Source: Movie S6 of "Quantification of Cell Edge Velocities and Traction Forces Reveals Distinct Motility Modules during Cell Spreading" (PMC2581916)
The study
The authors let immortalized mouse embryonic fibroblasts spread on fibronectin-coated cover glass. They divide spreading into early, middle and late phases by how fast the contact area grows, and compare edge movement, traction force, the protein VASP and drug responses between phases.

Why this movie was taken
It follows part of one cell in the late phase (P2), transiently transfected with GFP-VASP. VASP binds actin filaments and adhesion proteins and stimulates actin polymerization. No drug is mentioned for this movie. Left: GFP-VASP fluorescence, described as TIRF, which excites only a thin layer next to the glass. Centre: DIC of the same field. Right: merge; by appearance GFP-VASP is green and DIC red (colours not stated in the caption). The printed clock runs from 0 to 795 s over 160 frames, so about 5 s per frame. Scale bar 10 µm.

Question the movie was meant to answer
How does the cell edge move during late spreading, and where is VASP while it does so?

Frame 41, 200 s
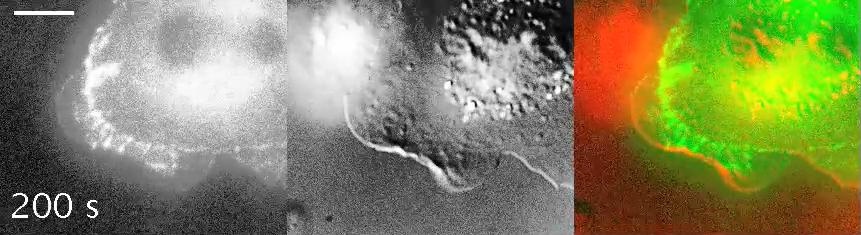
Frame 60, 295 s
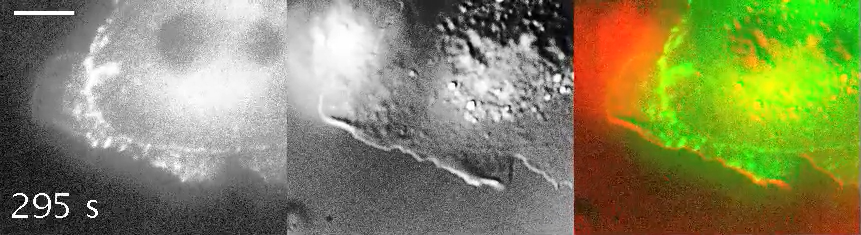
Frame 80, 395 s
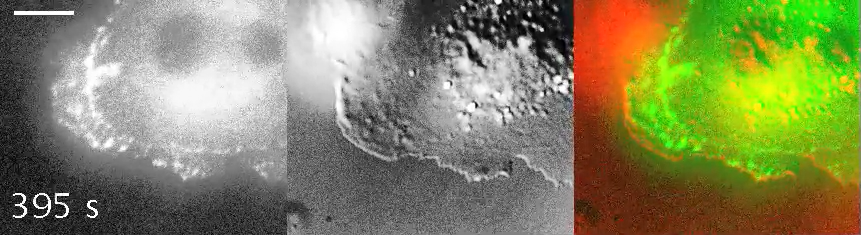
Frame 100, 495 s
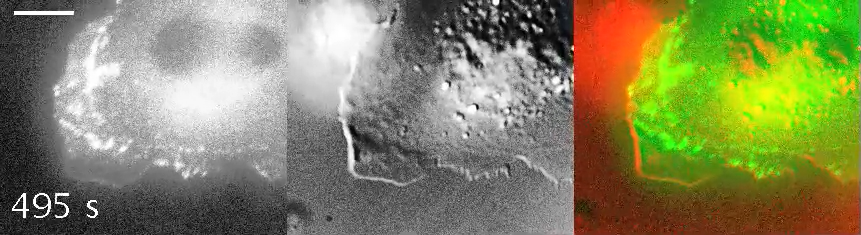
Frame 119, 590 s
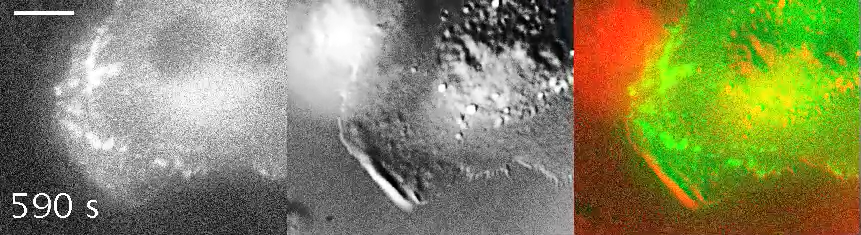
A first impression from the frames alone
Reversal to ruffling travels along the margin, twice in the same direction over the same stretch, with the corner as the apparent start point. Seen: thin edge turns into thick fold progressively from corner to lobe in frames 41-59 and again in frames 115-136. The notes measured about 6-8 um/min for both passes. Between them, withdrawal also spreads from beside the corner up the side (frames 61-68). Known: lateral protrusion waves occur in other spreading cells. Inference: the repeated direction suggests either a fixed start site (high curvature, dense VASP clusters) or mechanical peeling, where a lifted fold drags its neighbour up. A purely biochemical wave need not restart at the same place. Two passes in one cell cannot show that the start site is preferred.

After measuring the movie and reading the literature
Cell-edge folding travels along the margin
In one spreading fibroblast, the edge stopped advancing and folded back in a wave along the same stretch of margin twice, and both times the advance itself had swept along that stretch about two minutes earlier; what links the two is untested.

Tests missing or failed, first. The movie has no perturbation and no signalling readout, so peeling and a signalling wave cannot be separated. A direct comparison went against a fixed local protrusion lifetime: constant reversal speed fits as well or better in 3 of 3 stretches. Repetition in other cells could not be tested.

What is seen. As this fibroblast spreads, its margin sends out thin lamellae, stalls, and folds back. I traced the edge through 160 frames and mapped its velocity. The travelling reversal is real in 2 of 2 passes over the lower stretch, in one cell. The GFP outline shows it too, by eye, so DIC shading cannot account for it.

The details differ from the first reading. In episode 1 the corner reverses by frames 28-30, and reversal reaches the lobe at 8.8 µm/min over 20 µm. A side arm reverses at frames 57-67, but tracking fails between the arms and a neighbour's glare covers part. Episode 2 runs at 7.9 µm/min over 18 µm, and its last stretch turns all at once. Its fold is visible by frames 89-93. The two starts are about 8 µm apart. Both are kinks, though a fold tip makes its own kink. On the adjacent right lobe, one early fold travels the opposite way. VASP puncta were not densest at either start. A fixed start is therefore not supported, though two starts cannot test preference.

Protrusion also begins as a travelling front on the lower stretch. Mean delay from onset to reversal is 118±20 and 119±11 s at a 20% rise threshold. The agreement is suggestive only. It changes with threshold; adding the last stretch of episode 2 makes it 109±25 s; and the side arm has delays of 100-190 s. VASP puncta appear around reversal, with scatter too large to give an order.

What is inferred. A lateral protrusion wave with a trailing reversal is the account I favour, at about even odds. Peeling remains a serious rival, and the two may act together.

What is known. The source paper names ruffling in this cell and shows only two VASP stills of it. It reports lateral propagation in other late-phase cells at 0.38-1.5 µm/s with short contraction cycles. PMC3914813 summarizes travelling and splitting protrusions. What remains is a slower case, about 0.13 µm/s, in one cell: a new case of a known kind. Edge maps of many cells would test the delay; cutting the fold would test peeling.

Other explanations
1. Mechanical peeling or dragging by the fold (35% as main driver; it may coexist with a wave). For: constant reversal speed fits best in episode 2 and the side arm; the fold is coherent and its tip coincides with the front. Against: it does not explain why onset travels first. The test, cutting the fold, cannot be run here.

2. Fixed start site set by the corner or dense VASP clusters (10%). For: both starts lie at a convex kink. Against: starts are 8 µm apart, and a fold tip makes its own kink. VASP puncta in the band just inside the edge were not highest at the start: before episode 1, 5.4-8.2 at 124-140 deg against 12.5 at 164; before episode 2, 6-8 at 140-156 deg against 10.2 at 132 and 9.4 at 100. VASP arrival has median lag 0, +5 and -7.5 s to reversal, but scatter to about ±100 s, so order cannot be given. Two starts cannot test preference.

3. DIC shading (<3% for the front). It inflates fold thickness, but contour and GFP images show reversal.

4. Independent local reversals in chance order (<5%). Against: monotonic trend over 18-20 µm in 2 of 2 passes. Not tested statistically with independent samples.

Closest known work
PMC2581916 (source, opened): nearest. Same: zones of edge activity travelling along the margin in late-phase fibroblasts. Differs: periodic contractions with a ~20 s cycle at 0.38-1.5 µm/s, against one slow cycle of minutes at about 0.13 µm/s.

PMC3914813 (opened, passages): a modelling paper citing lateral waves round spreading cells (Döbereiner 2006) and bulges that split and travel in different directions (Machacek and Danuser V-state). Same: episode 1's two arms resemble a splitting bulge. The two cited originals were not opened.

PMC3305346 (opened, passages): protrusive motion travels along the boundary of Dictyostelium; curvature peaks start with protrusions. Other cell type; ~35 µm/min without surface contact.

PMC7380942 (opened, passages): Rac/Rho waves, front to rear rather than along the edge.

PMC6635457 and PMC8942371: abstracts only.

Left as new: only this cell's slow ruffling wave, its two passes, and the similar mean delay.

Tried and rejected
- A fixed local protrusion lifetime as the main claim: withdrawn, because constant speed fits as well or better in 3 of 3 stretches.
- First episode 2 timing failed with an index error; redone in checks.
- In episode 2, 142-146 deg pick a later small maximum (frames 128-129; r -0.68), and 92-104 deg reverse together. Both were left out of the 119±11 s figure after seeing the data; with 92-104 deg it is 109±25 s.
- The delay changes with the onset threshold: episode 1 lower stretch 135, 118, 108, 83 s at 10, 20, 30, 50%.
- VASP lag was too scattered to order VASP and reversal.
- A global threshold for the right-lobe fold was uninformative; the kymograph in a check was clear.
- Tracking below 75 deg missed the right lobe in early frames, and above about 170 deg jumped to glare; neither is used.

